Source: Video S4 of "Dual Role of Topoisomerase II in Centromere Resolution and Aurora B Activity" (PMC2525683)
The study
The authors deplete topoisomerase II (TOPO II), an enzyme that removes interlinks between DNA strands, from cultured Drosophila S2 cells by RNA interference, and film chromosomes and centromeres during mitosis.

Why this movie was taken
It is the later RNAi time point, 96 h after adding the double-stranded RNA; other movies show an untreated control and 72 h of RNAi. The cell stably expresses RFP-H2B (histone, marks chromatin, red) and CID-GFP (marks centromeres, green). Left: merge of both channels. Right: CID-GFP alone in white, with small coloured dots (green, red, blue, white) added by the authors; dots of the same colour mark the two CID-GFP signals that they assigned to one centromere pair by following them through the optical sections. Confocal z-stacks of ten sections covering 10 µm, one every 15 s. The printed clock is in seconds, from -30 to 255; the authors set 0 at anaphase onset. No scale bar is visible in the frames supplied.

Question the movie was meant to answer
How do the chromatin and the two members of each marked centromere pair move over time in a cell depleted of TOPO II?

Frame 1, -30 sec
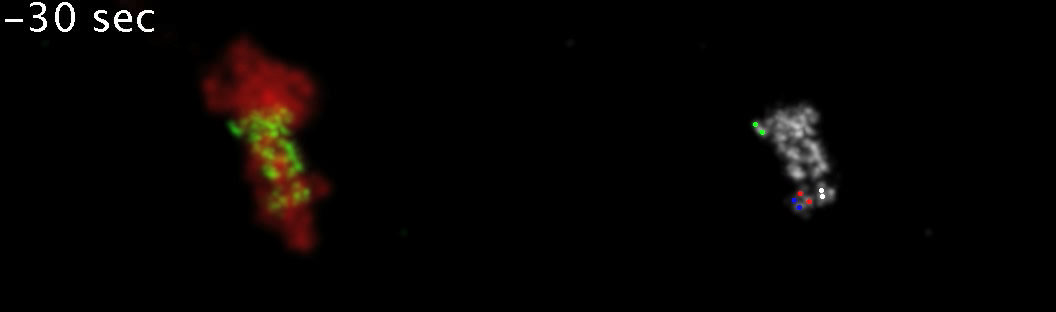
A Drosophila S2 cell is in late mitosis, just before anaphase, with its replicated chromosomes still gathered in one mass. H2B marks their chromatin; CID, the centromeric histone H3 variant, marks where each sister chromatid builds its kinetochore. Normally sister kinetochores attach to microtubules from opposite poles, and the pull is resisted by cohesin and by DNA interlinks left from replication. TOPO II removes those interlinks by passing one duplex through another; at anaphase separase cleaves cohesin, and the sisters part. After 96 h of RNAi, the test is whether sister centromeres still go to opposite poles, and whether arms follow, when interlinks probably persist.

The centromeres lie in an elongated, ragged band within the chromatin, resembling a metaphase plate, although the spindle is unlabelled and its axis must be inferred. Part of the band already shows two rows. Bulky chromatin lacking CID extends beyond both ends, probably arms lying outside the spindle. The green-marked pair sits off the side of the main cluster, perhaps uncongressed or pulled poleward, and the other three lie at the opposite end of the band. The members of each marked pair are close together and lie nearly along the band, within about 25° of its length. In this study's untreated control, marked sisters instead straddle the plate, one in each row, as bi-oriented sisters should. The marked pairs therefore do not look bi-oriented, although one time point cannot settle this.

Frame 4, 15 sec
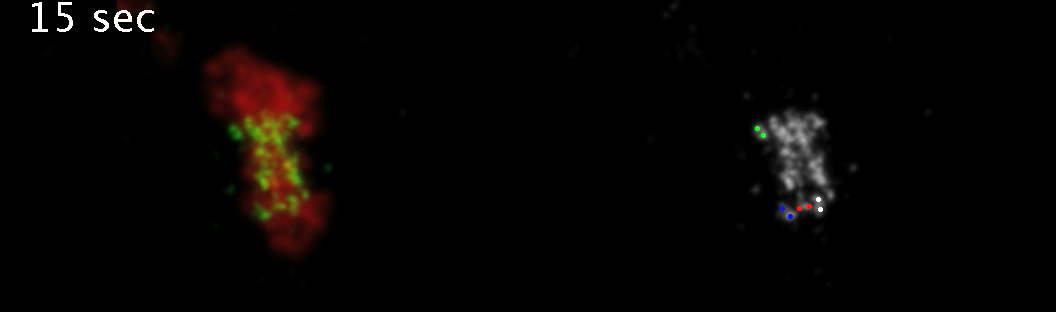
By the authors' clock anaphase has begun, but the spindle has not yet clearly parted the centromere population. Two CID rows flank a gap along the half of the band away from the green-marked pair, which supports placing the spindle axis across the band's short dimension. Yet the gap was already about as clear at -15 s, and the rows are little farther apart now. In the untreated control such rows exist in metaphase, because bi-oriented sisters straddle the plate; some unmarked pairs here may therefore be bi-oriented too.

The early movement is of marked pairs, and their sisters have not split. The blue pair shifts as a unit toward one side while the white pair stays on the other; the white sisters are only slightly farther apart, and the red pair has turned across the band without widening. The green pair stays together at its outlying position. This suggests that a whole pair is being pulled toward one pole, as expected if both sister kinetochores bind microtubules from the same pole, with persistent interlinks possibly holding them together. Slow or late disjunction is still possible this early. The bulky arm chromatin has not divided and remains at both ends of the band.

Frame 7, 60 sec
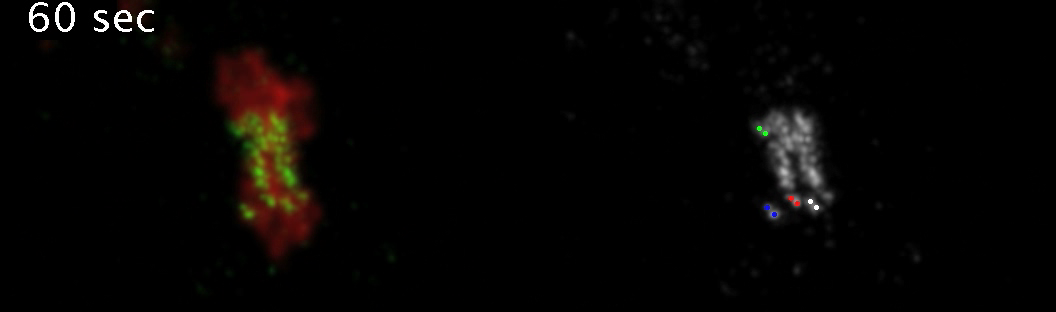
A minute into anaphase the spindle still holds most centromeres near their pre-anaphase spacing. The gap between the two CID rows partly fills at 30-45 s; by 60 s the rows stand out along most of the band, still bridged near the green-marked pair, but they are at most about a fifth farther apart than at -30 s. In the untreated control, sister rows are already about twice their metaphase distance apart 30 s after onset. Poleward movement here is therefore late or restrained, as persistent interlinks could cause; poor attachment, or a different choice of time zero, would also fit.

All four marked pairs stay intact. The blue sisters move farther outward together, beyond the row on their side; the red pair shifts toward that side, while the white pair stays nearer the opposite row. The pairs therefore spread from one another without their sisters parting, and the white sisters' slight widening has not continued. This strengthens the case for whole pairs being pulled to one pole, probably by same-pole attachments. The unmarked rows could contain separated sisters, bi-oriented sisters not yet separated, intact pairs, or a mixture.

H2B-marked chromatin still fills the gap between the rows and the arm masses remain undivided, consistent with persistent interlinks, though these are not seen directly.

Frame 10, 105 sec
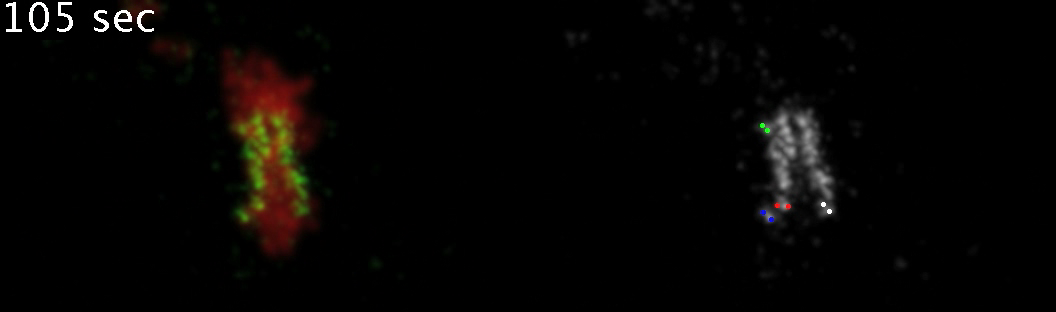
The spindle now begins to move the centromeres poleward, and it pulls whole pairs apart from each other. The two CID rows hold their spacing until about 75 s, then separate; by 105 s they are about a third farther apart than at 60 s at the red-white end and much less so at the other. The white pair moves out to the end of one row, mostly by 75 s, and the red pair then moves the opposite way to join the other row, near the blue pair. The red-to-white distance more than doubles, yet each pair's own spacing changes no more than its frame-to-frame variation. Poleward force is therefore working, but on these sisters as units, strengthening the same-pole reading. If separase has cleaved cohesin, persistent DNA interlinks could be what still joins them; incomplete cohesin cleavage is not excluded.

The rows also part near the green pair, where centromeres still bridged them at 75 s; a narrow gap now runs nearly the whole band. The green pair remains intact at the outer edge of its row.

The arms do not follow: H2B-marked chromatin spans the gap and both end masses remain undivided, so mainly the centromere regions are yielding to the pull.

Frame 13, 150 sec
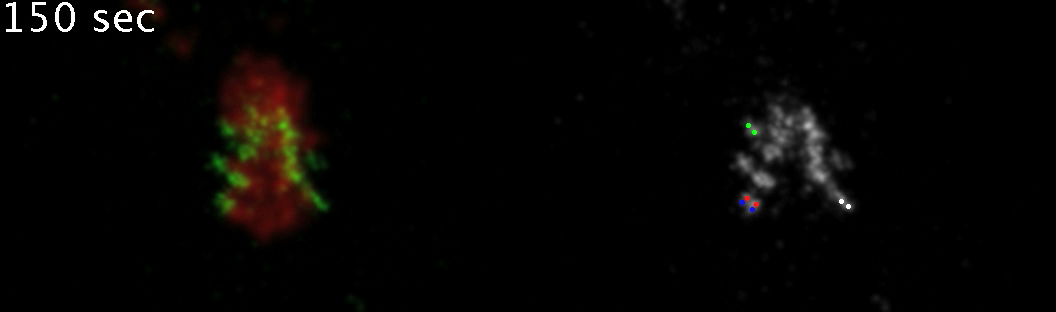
The spindle keeps pulling the centromeres poleward, but they now advance unevenly. The two CID rows, nearly parallel at 105 s, splay into a wedge, and the red-to-white distance roughly doubles again. The rows stay close at the opposite end, where CID signals partly fill the gap again at 150 s.

The row on the green, red and blue side stays fairly coherent until 135 s, then breaks into clumps, some well ahead of others; on the white side the row stays continuous, but one unmarked clump has moved ahead of it by 150 s. Centromeres pulled by similar forces would spread like this if their chromosomes resist differently, perhaps through varying numbers of residual interlinks; uneven microtubule attachment is an alternative.

All four marked pairs remain unsplit more than two minutes into anaphase, long after the control's sisters have parted widely, making slow disjunction less likely. Red and blue now interleave in one CID clump, so telling the two pairs apart rests on the authors' tracking through the sections; both travel to the same side either way.

H2B chromatin remains continuous between the rows. The arm mass at the wide end shortens and broadens, probably because the diverging centromeres are dragging it outward, without dividing it.

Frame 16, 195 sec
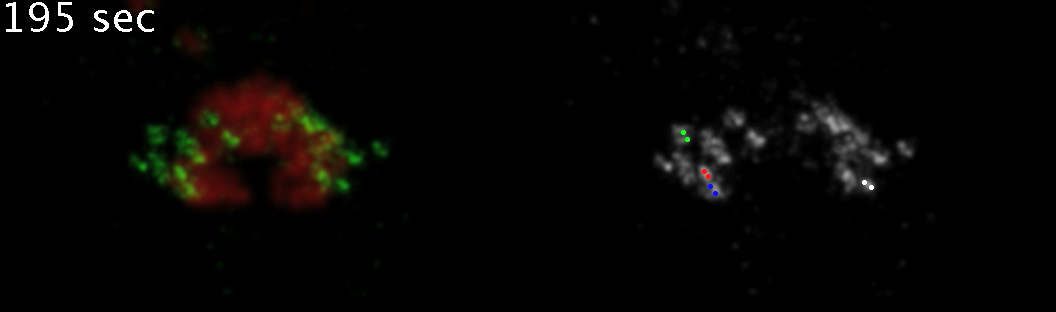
The chromosomes' arms now yield to poleward pull, at the wide end only. Before they do, unmarked centromeres on both sides run ahead of the main H2B mass, most clearly by 180 s, and the green pair moves out with those on its side; some chromosomes are already free to move while the bulk stays joined. H2B chromatin thins between the CID groups, a hole opens by 180 s, and by 195 s the strip closing its outer side has parted.

The red-to-white distance grows modestly until 180 s, then jumps by nearly half in one interval, mostly because the red pair moves poleward. The blue and green pairs also step away from white together with it, and green lies toward the end that is still joined. Loss of the bridge may have released load on the whole set, or spindle elongation may have sped up and broken the bridge; the timing alone cannot say which came first. The links may have resolved slowly, slipped or broken; fine DNA threads could persist below H2B detection.

All four pairs remain unsplit, and red and blue resolve again as separate pairs. Arms can therefore part here with sisters still together, probably because whole chromosomes are going to opposite poles.

At the other end, undivided chromatin shortens into an arch joining the two groups, where some centromeres lag, consistent with surviving entanglements. Not only centromere regions are now yielding.

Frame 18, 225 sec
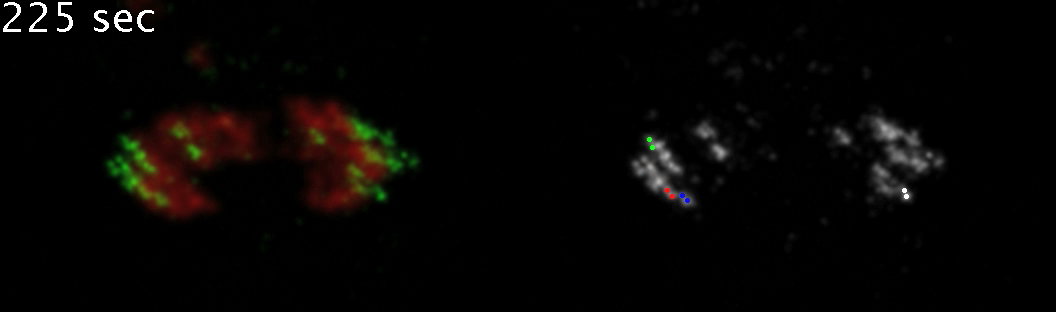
The spindle now divides the remaining arm chromatin, sending two masses to opposite poles while every marked sister pair stays intact. The H2B arch first stretches and flattens, still continuous at 210 s, and by 225 s it has parted except for a very faint bridge. The entanglements I inferred there were therefore not permanent. Residual TOPO II could have resolved them, or they slipped or broke; simple overlap of unlinked arms is also possible.

The red-to-white distance grows by nearly half again, slightly faster before the arch opens than after, so this parting brings no sudden release of these pairs. Trailing centromeres near the main groups catch up, tightening CID at the poleward edges, with arms behind. A few still lag on each side but move poleward too. Spindle elongation may contribute, but the poles are unlabelled.

Green, red and blue have gone one way and white the other, all unsplit. These chromosomes are probably segregating whole, so arm separation here need not mean sister separation.

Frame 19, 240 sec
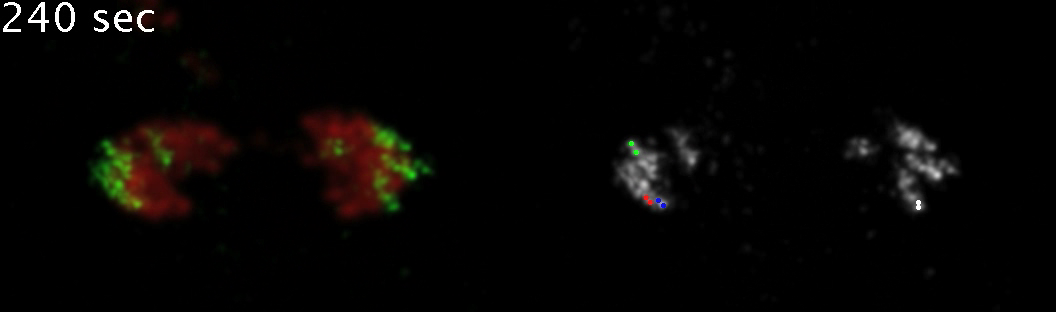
The two chromosome masses are now moving apart largely as whole units, with little sign that their arms still hold them back. The H2B-free gap roughly doubles, and it widens about as much as the red-to-white distance, which grows by about a seventh. Each mass keeps nearly the same pole-to-tip length, so trailing arms are keeping pace rather than stretching. Spindle elongation would produce this, although with unlabelled poles, kinetochores moving toward them could contribute too.

On the green, red and blue side, the lagging centromeres move faster than the leading cluster and partly catch up, so they probably have working poleward attachments. On the white side the laggard roughly holds its distance behind the leaders.

Only very faint H2B traces remain between the masses, possibly remnants of the bridge; finer DNA threads cannot be excluded. All four marked pairs keep their spacing within earlier variation, so these sisters still travel together after the arm masses have separated.

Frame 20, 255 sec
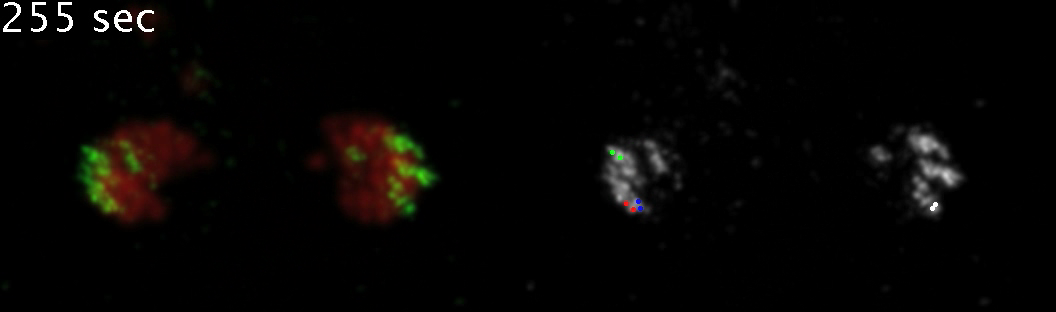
The chromosome masses keep separating, and each now draws in behind its centromeres. The red-to-white distance grows by about an eighth, but the leading centromeres advance less than the marked pairs and laggards behind them. The white-side laggard, which had held its distance, now gains on its leaders, so it too probably has a working poleward attachment. Both H2B masses shorten and the gap between them widens faster than their leading edges move, so trailing arms are pulling in, through recoil, compaction or centromeres catching up. Spindle elongation alone would not do this. A small faint H2B tip trails from each mass toward the other, probably bridge remnants.

All four pairs finish unsplit: green, red and blue at one pole, white at the other. The slight red widening is within earlier variation. For these chromosomes, sisters probably went to one pole together, which would leave the daughters aneuploid. Same-pole attachment and unresolved interlinks both fit; neither is directly visible, and the unmarked centromeres remain unassigned.

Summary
Mitosis normally pulls sister centromeres to opposite poles once cohesin is cleaved and TOPO II has removed the DNA interlinks. In this depleted cell, the spindle moves the marked sisters as pairs. At -30 s, CID-marked centromeres form a plate-like band, partly resolved into two rows, with bulky arm chromatin beyond its ends. The marked pairs lie along the band rather than across it, unlike the untreated control. Blue drifts outward early, but the rows keep nearly their pre-anaphase spacing until about 75 s, whereas the control's are twice as far apart 30 s after onset. From 75 to 150 s, red joins blue on one side, white goes to the other, and the rows splay into a wedge while H2B chromatin still spans them.

The arms yield late: the wide end opens at 180-195 s, as the marked pairs step apart, and the remaining arch stretches and parts by 225 s except for a faint bridge. By 255 s two compact masses lead with their centromeres, with green, red and blue at one pole and white at the other. The probable faults are same-pole attachment, persistent sister interlinks, or both.

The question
The movie answers this clearly for the four marked pairs, provided the authors' pairing is right. The members of each pair move together to one pole, shown by 60, 150, 225 and 255 s; in the control movie every marked pair splits to opposite poles. Swapping red with blue signals, which interleave at 150 s, would not change this, since both pairs reach the same pole. A red-white mix-up in the crowded band at -30 s would matter more.

Chromatin first lags as a continuous mass, then divides between 180 and 225 s and follows the centromeres. The movie answers only partly for the whole cell, because most centromeres are unmarked, and some in the early rows may be bi-oriented. It does not answer why: interlinks and microtubules are unlabelled, and a single cell cannot establish TOPO II dependence.

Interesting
1. Anaphase proceeds with probably same-pole-attached pairs and the green pair off the plate. In other S2 cells, Aurora B is needed to convert same-pole attachments into bi-oriented ones (PMC3719216), so error correction may be weak here. In human cells, stable attachment can satisfy the checkpoint without bi-orientation (PMC4686852), which could explain why anaphase was not blocked. Moderately sure; film Mad2 or BubR1, an Aurora B sensor and tubulin.

2. The arm mass parts almost completely. When its wide end opens at 195 s, red, blue and green all step away from white, and that faster separation continues to 255 s with no further jump when the arch opens. The first bridge may have carried load, or spindle elongation may have sped up and broken it. If sisters co-segregate, these links could join different chromosomes. Low to moderate confidence; sever bridges by laser, and label the poles, individual arms and ultrafine DNA threads.

3. Laggards trail both groups at 225 s and gain on their leaders by 255 s. They may be merotelic, attached to both poles, or held back by arm entanglement. Sure of the lag, unsure of the cause; image kinetochore fibres at high resolution, or cut trailing arms.

